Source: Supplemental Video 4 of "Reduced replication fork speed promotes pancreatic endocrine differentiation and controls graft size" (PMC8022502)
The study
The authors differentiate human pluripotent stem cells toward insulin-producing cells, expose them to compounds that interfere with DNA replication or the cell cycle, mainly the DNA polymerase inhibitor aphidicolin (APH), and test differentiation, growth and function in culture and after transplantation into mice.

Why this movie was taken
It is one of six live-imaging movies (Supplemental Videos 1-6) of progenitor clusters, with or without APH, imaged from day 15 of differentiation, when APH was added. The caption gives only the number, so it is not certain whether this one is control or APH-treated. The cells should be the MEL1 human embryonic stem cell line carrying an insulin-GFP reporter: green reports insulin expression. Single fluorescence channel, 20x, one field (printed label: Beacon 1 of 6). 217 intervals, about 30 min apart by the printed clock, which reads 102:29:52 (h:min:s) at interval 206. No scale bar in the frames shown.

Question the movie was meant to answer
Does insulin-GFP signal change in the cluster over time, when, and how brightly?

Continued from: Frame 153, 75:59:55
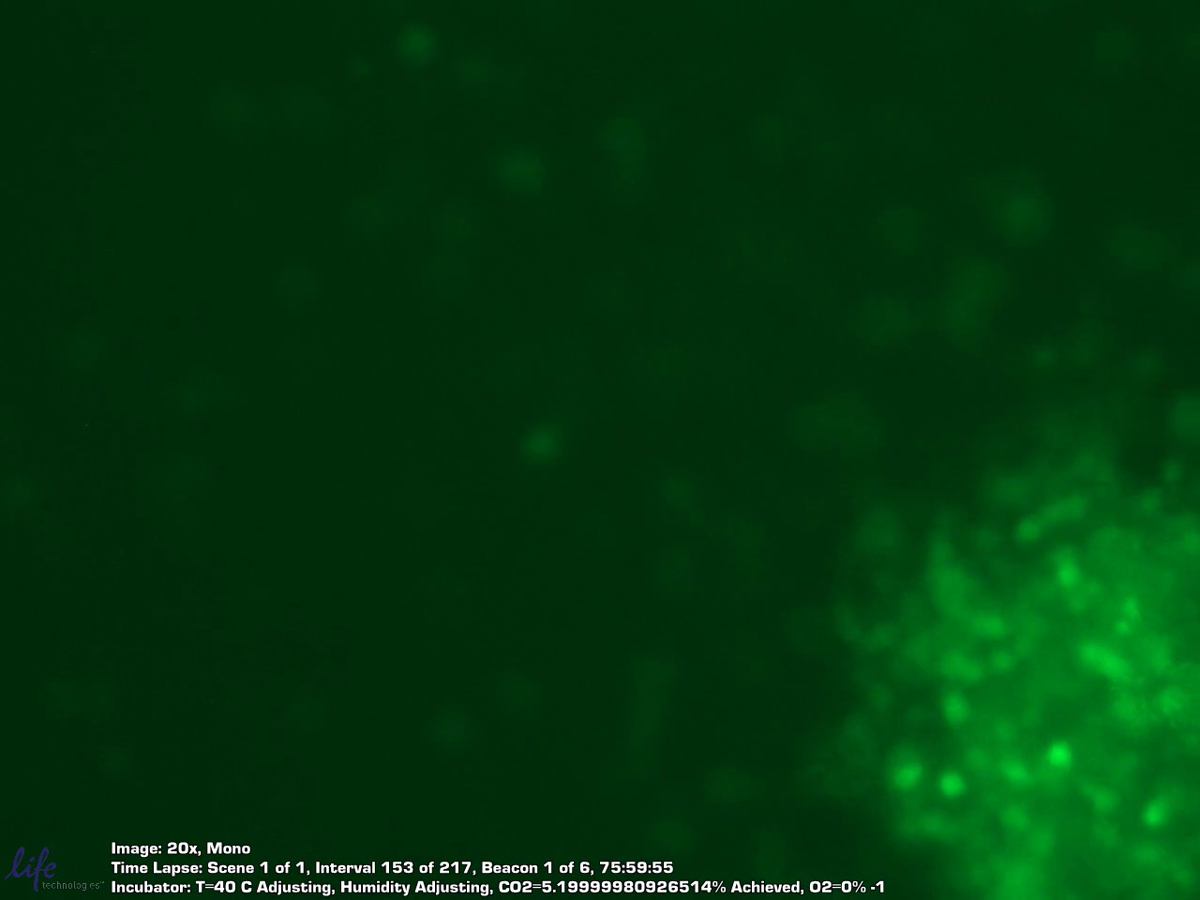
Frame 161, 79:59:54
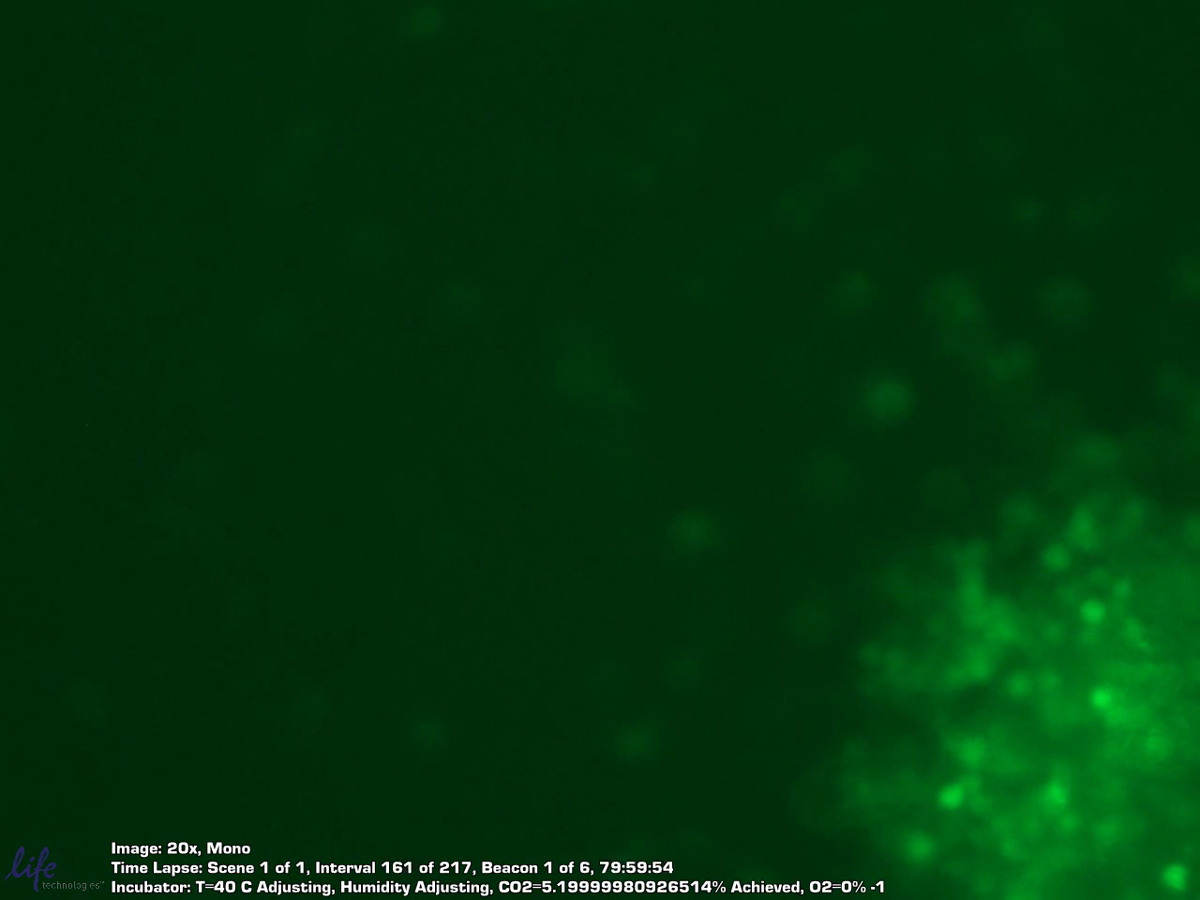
The cluster is now losing insulin reporter while its edge becomes looser and lobed. Total GFP in view falls by about a fifth over these four hours; the hazy tissue dims while the brightest single cells hold their level, so general dimming of the illumination is unlikely. By 79.5 to 80 h, fingers of GFP-positive tissue stand out on the upper and medium-facing sides with dim gaps between them. Cells thinning out or dying there would explain both, though focus could contribute. One faint spot moves steadily away from the cluster from about 78.5 h, by roughly two cell widths, while a brighter one near the upper edge holds still. Their different behaviour argues against simple shared drift and fits a weakly positive cell migrating while another stays attached, but neither is proven alive.

The upper-edge pair separates into two rounded cells by about 77.5 h, meets again as a streak at 78.5 h, then is two-peaked again, so these are probably two neighbours that stay in contact while changing shape.

At the lower margin, the two similar cells lose their equal brightness by 76.5 h as one dims, which weakens my earlier case for division.

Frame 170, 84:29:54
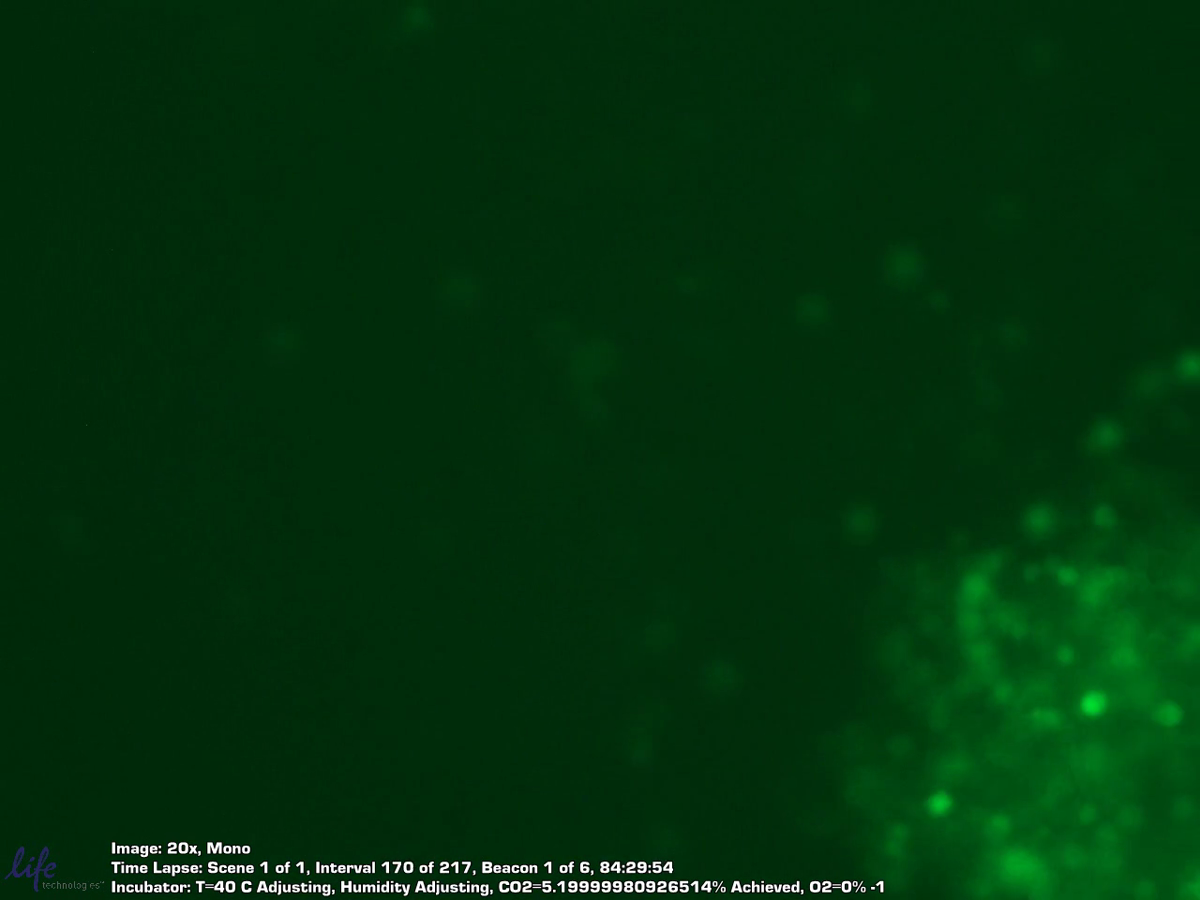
The cluster is losing insulin reporter quickly as its upper side comes apart into individual positive cells. About a third of the GFP in view goes in these 4.5 hours, and the tissue dims by about a quarter per area. From about 81.5 h two rounded cells stay almost in place as the glowing tissue below them recedes, and beyond them a loose row of positive cells sharpens where there was only haze. Cells left behind by a retreating margin would explain this better than cells actively crawling out, though a focus change may sharpen them.

A straight column of positive tissue bends into an arc around a dim area by 84 h, probably by rearranging around GFP-negative cells or a small cavity. Just above that area, a rounded cell is lost between 82 and 83 h and small dots and thin streaks appear nearby; fragmentation, extended processes or defocus are all possible.

The outlying spot I described as migrating stops moving away and vanishes by 83 h, so a floating or dying cell is now as plausible. The bright interior cell persists, with no new insulin activation evident.

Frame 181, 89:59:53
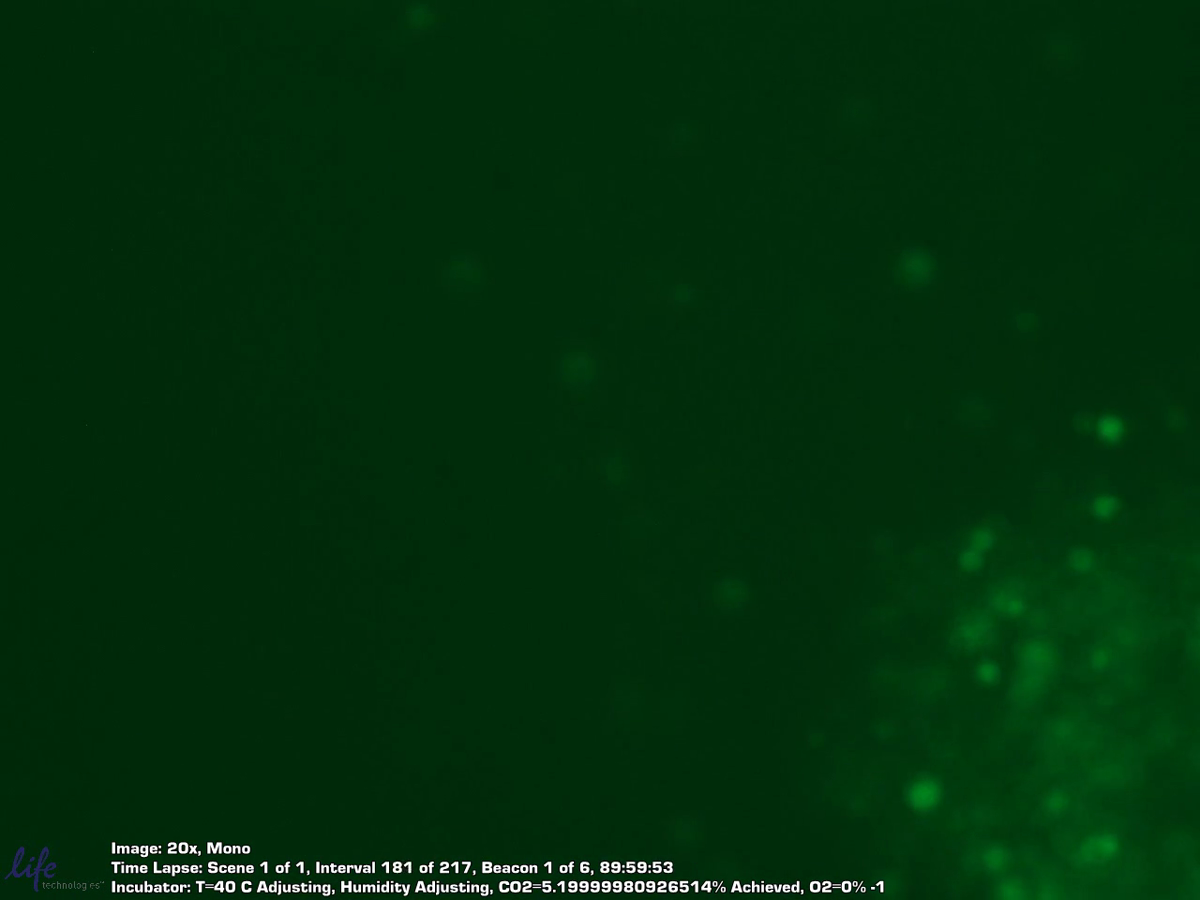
The cluster is losing insulin reporter, first gradually and then cell by cell, and more than half of the GFP left in view at 84.5 h is gone by 90 h. Its interior glow fades throughout, while the lower-margin cell and the outermost upper-edge cell stay bright, so bleaching or dimmer illumination alone cannot explain it. Thinning tissue, dying positive cells or tissue leaving the focal plane could. GFP is usually stable, so lower insulin transcription would not be expected to dim it this quickly.

The arc comes apart: its lower half fades by about 86.5 h, and the rest shortens to two small bead-like signals by 90 h, either rounded cells or fragments. The bright interior cell shows a small tail at about 87.5 to 88 h and is lost at 89.5 h, when a broader, dimmer patch stands beside its place, either the same cell shifted, burst or defocused, or a neighbour. An upper-edge rounded cell is lost in the same half hour, while its neighbours keep their brightness and width, so a focus change across the field is unlikely. The lower-margin cell grows about 40% wider and dimmer while its total GFP does not fall, as swelling with an intact membrane, or slight defocus, would produce.

Damage now seems more plausible than simple loosening. All five companion fields are losing reporter too, so a shared culture or imaging stress explains it at least as well as APH toxicity, and no new insulin activation is evident.

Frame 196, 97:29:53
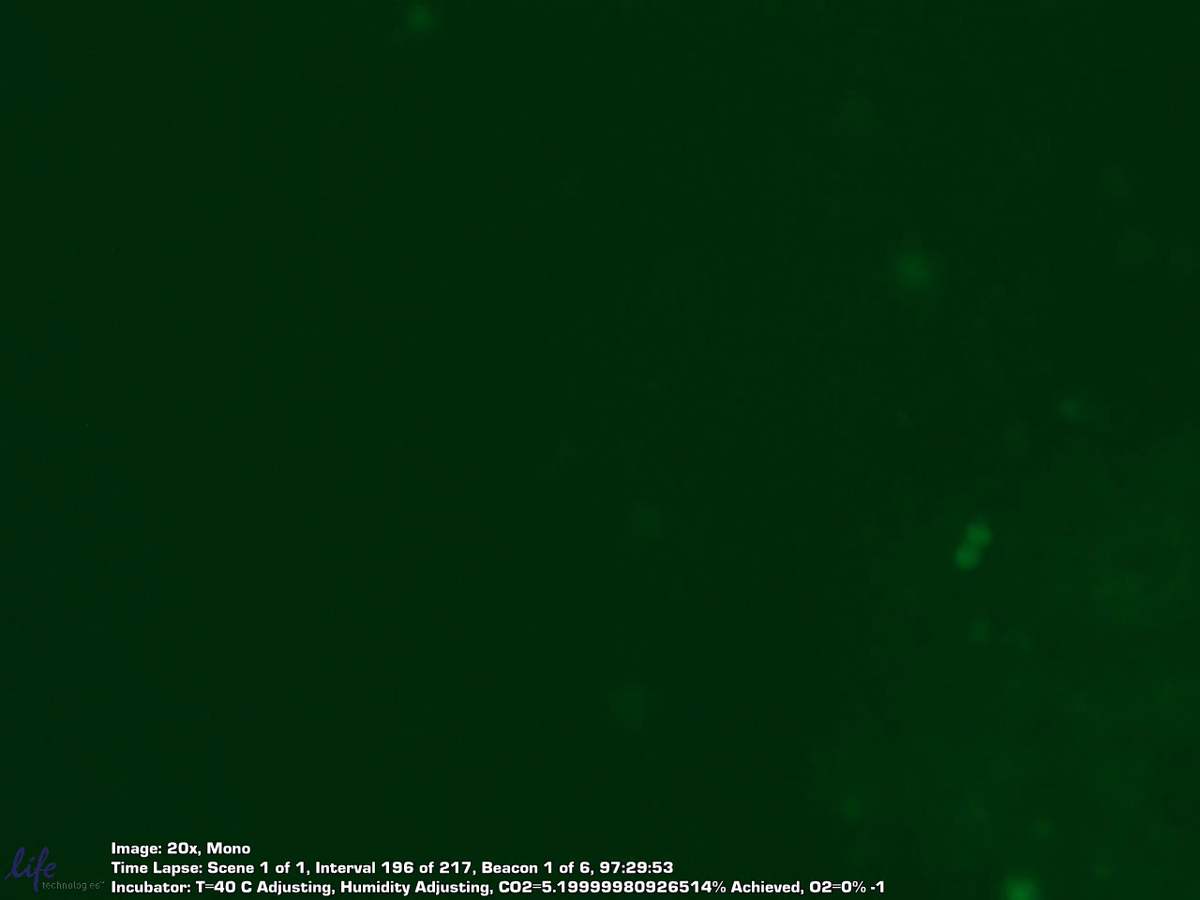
The cluster is losing most of its insulin-GFP cells one at a time, and cell death is now the leading explanation. The bright lower-margin cell, swollen until then and still holding its GFP, is lost between 90.5 and 91 h; the outermost upper-edge cell and a compact interior cell go together between 94 and 94.5 h, and the remaining upper-edge cell by 95.5 h. These vanish almost in place within a single half hour, as expected if membranes rupture and soluble GFP escapes; insulin shutdown would leave stable GFP to fade slowly. Surviving neighbours keep the same brightness and width across the 94 h losses, which argues against a focus change. The interior haze dims more gradually, probably as many weakly positive cells are lost or leave focus.

The two bead-like signals keep their place and rounded outlines throughout, so bleaching or dimmer illumination cannot explain the losses, and a simple fragment is less likely there. They probably retain intact membranes, but their stillness does not show they are alive.

Loss of reporter here means loss of cells or of focus, not reversed differentiation. All five companion fields, which should include controls, also lose most of their reporter by about this time, so APH is not needed to explain it. Prolonged imaging or poor culture conditions (the incubator display reads 40 °C in all six) are more likely causes, though APH could still add to them.

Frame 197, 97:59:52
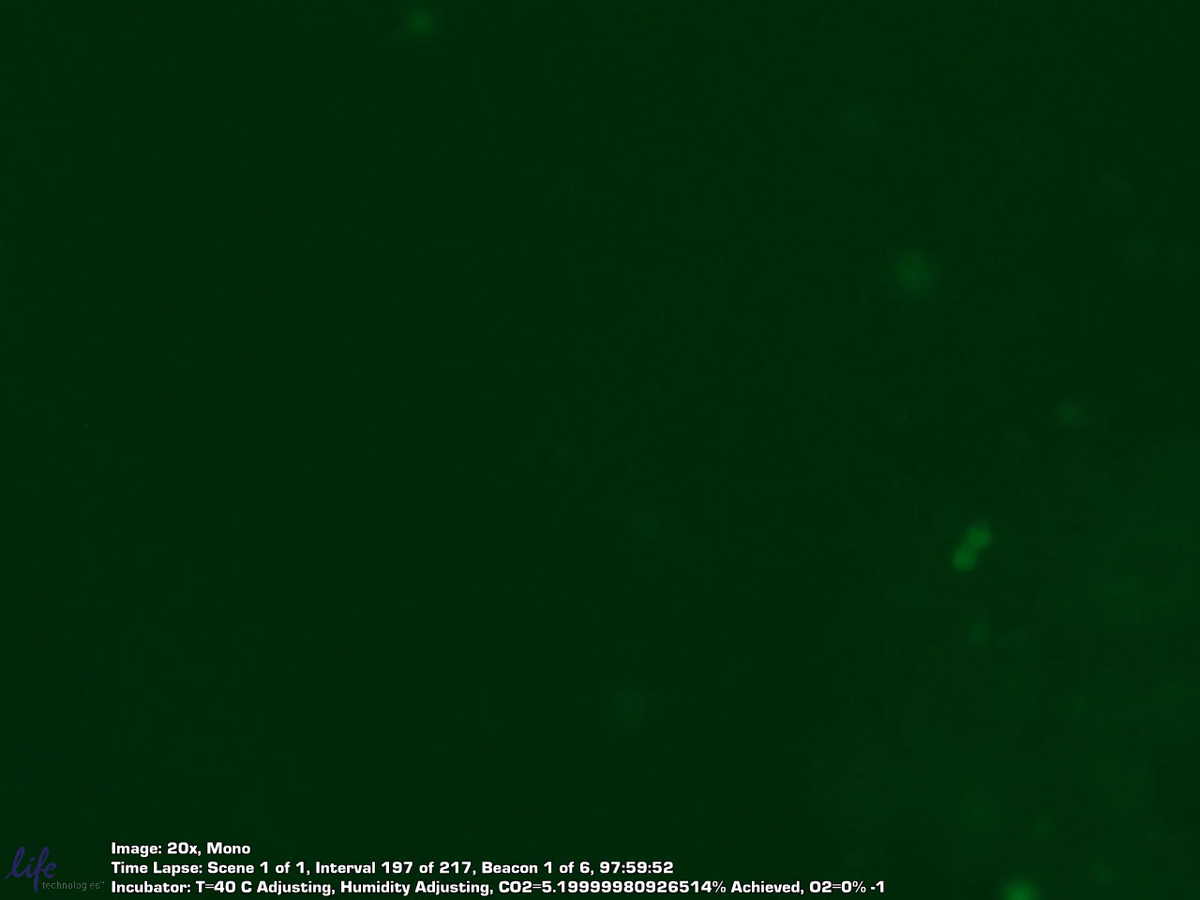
The cluster has not visibly changed over this half hour: it loses no further distinct insulin-GFP cell and activates none. The two bead-like signals stay in contact, with rounded outlines and similar brightness, and the slight lengthening of the pair is too small to count as movement or division. Their persistence shows that they still hold GFP, probably behind intact membranes, but not that they are metabolically active.

The outlying spots and the positive cell at the lower field edge also remain, so the cell-by-cell losses have paused, perhaps because few bright cells are left to lose. A weak, patchy glow still marks the cluster's body beside the pair, so the tissue has not simply detached as a whole. That glow could come from dim insulin-GFP cells, out-of-focus signal or autofluorescence of dying tissue. GFP-negative cells cannot be assessed in this channel, so how much of the cluster survives is unknown.

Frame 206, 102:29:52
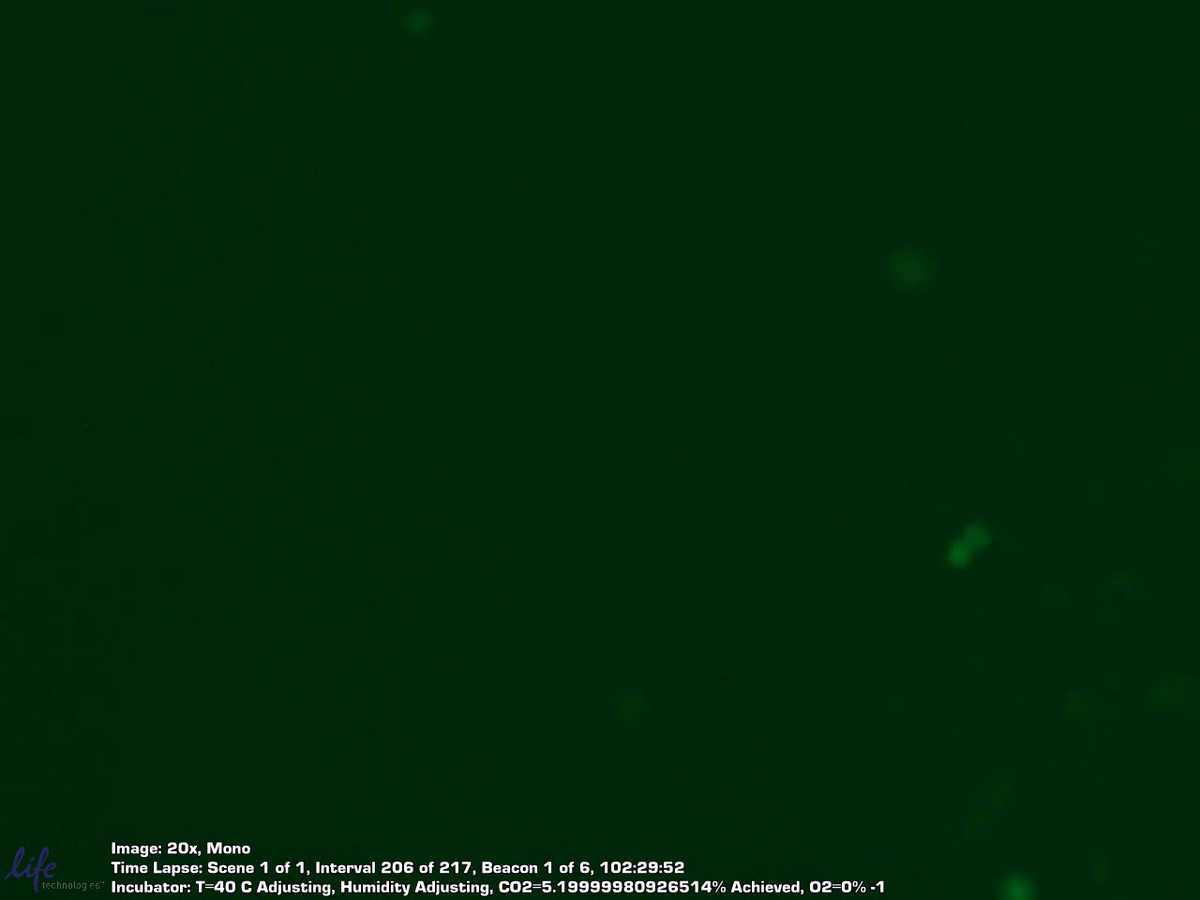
The cluster's weak insulin-GFP signal continues to fade, and no new cell clearly activates insulin. The body's glow looks sharply weaker by 98.5 to 99 h, but the cell-free medium darkens at the same moment in this and all five companion fields, so most of that step is a shared imaging change. Measured against the medium, the glow only keeps declining, to about half by 102.5 h. A faint positive spot above the pair does disappear by 98.5 h, and a small one near it by about 99.5 h, while the pair stays bright. Continuing death of weakly positive cells, with soluble GFP escaping, would explain this, but tissue leaving focus could too.

A hazy ring several cells wide stands out around a dim centre by 98.5 to 99 h, stays unchanged until about 101 h, then gives way to faint patches by 101.5 h in a single step. It is so close to the level of the medium that video compression could produce both its steadiness and its sudden change, so its breakup should not be read as disintegration of tissue. It may be positive cells around a cavity or a defocused remnant.

The bead-like pair turns slightly in the last half hour but stays joined, so it probably retains intact membranes.

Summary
Day-15 pancreatic progenitors can leave the cell cycle and, in the known sequence, pass through transient NGN3 to hormone expression. Insulin-promoter GFP reports this late step, with hours of delay. At the start, two cells were clearly positive and a handful faint, so these had activated insulin before imaging. Through 17 h the positive cells mainly changed shape and rearranged. From about 20-22 h, and more convincingly from 32-34 h, weak reporter spread through the cluster, and by 54-58 h many cells were distinctly positive. Meanwhile the tissue contracted into a rounder mass and drifted partly out of the field, with strands and a straight edge suggesting tension. Reporter kept rising: total GFP in view levelled off at about 65-70 h and tissue brightness peaked at about 72 h. The edge loosened from 74 h as signal began to fall; total GFP in view was down by a third at 80 h and by more than half at 84.5 h. Bright cells were then lost one by one between about 89 and 96 h, probably through cell death. The last bead-like pair went one cell at a time at 105-106 h, leaving scattered spots and faint patches at 108 h.

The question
The movie answers this partly. Insulin-GFP does change: it is sparse at 0 h, weak but widespread by 27 h, strongest at about 65-73 h, falling from about 73 h, and almost gone by 97.5 h. The rise over some 40 h against dark medium, with total signal growing while the visible tissue shrank, supports GFP accumulating in cells. Its size is uncertain, because packing, focus, drift and instrument steps shared by all six fields (27.5, 60.5-64 and 98.5 h) alter apparent brightness. "How brightly" is therefore only relative. The companion movies rise, peak (62-72 h) and collapse on a similar schedule, so the late loss is probably shared culture or imaging failure and not reversed differentiation or an effect of APH alone. The three fields of Videos 4-6 (printed Beacons 1-3) become brighter than those of Videos 1-3 and fall to half their peak about 6-13 h later. This could mark two treatment groups, but nothing in the movies names them and clusters differ in size and position, so assigning APH remains a guess.

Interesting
1. Positive cells vanished almost in place within half an hour (89-96 h), while a neighbouring pair persisted about ten hours longer. One cell first widened by about 40% without losing total GFP, so swelling followed by membrane rupture is likely, though slight defocus could also widen it. A viability dye, caspase reporter and z-stacks, at verified 37 °C (the display reads 40 °C) and with less light exposure, would separate death, its cause and focus loss.

2. The cluster contracted while insulin reporter rose (27-65 h). Contraction is fairly certain, a link to differentiation only a guess. In other human stem-cell-derived progenitors, lowering F-actin with latrunculin B reduces nuclear YAP1 and promotes NEUROG3-positive endocrine progenitors (PMC12069894), so the cytoskeleton can affect fate directly, and both processes could also simply progress with time. Blebbistatin with a nuclear label, begun after NEUROG3 expression to avoid that early effect, would test whether reporter recruitment depends on contraction.

3. A granular, streaked body condensed at 58 h, then opened into rings and faded by 70 h. It could be a fragmenting cell, autofluorescent debris or a living cell rearranging vesicles; confidence in any one is low. Imaging a second channel for autofluorescence, with lysosomal and death dyes, would distinguish them.

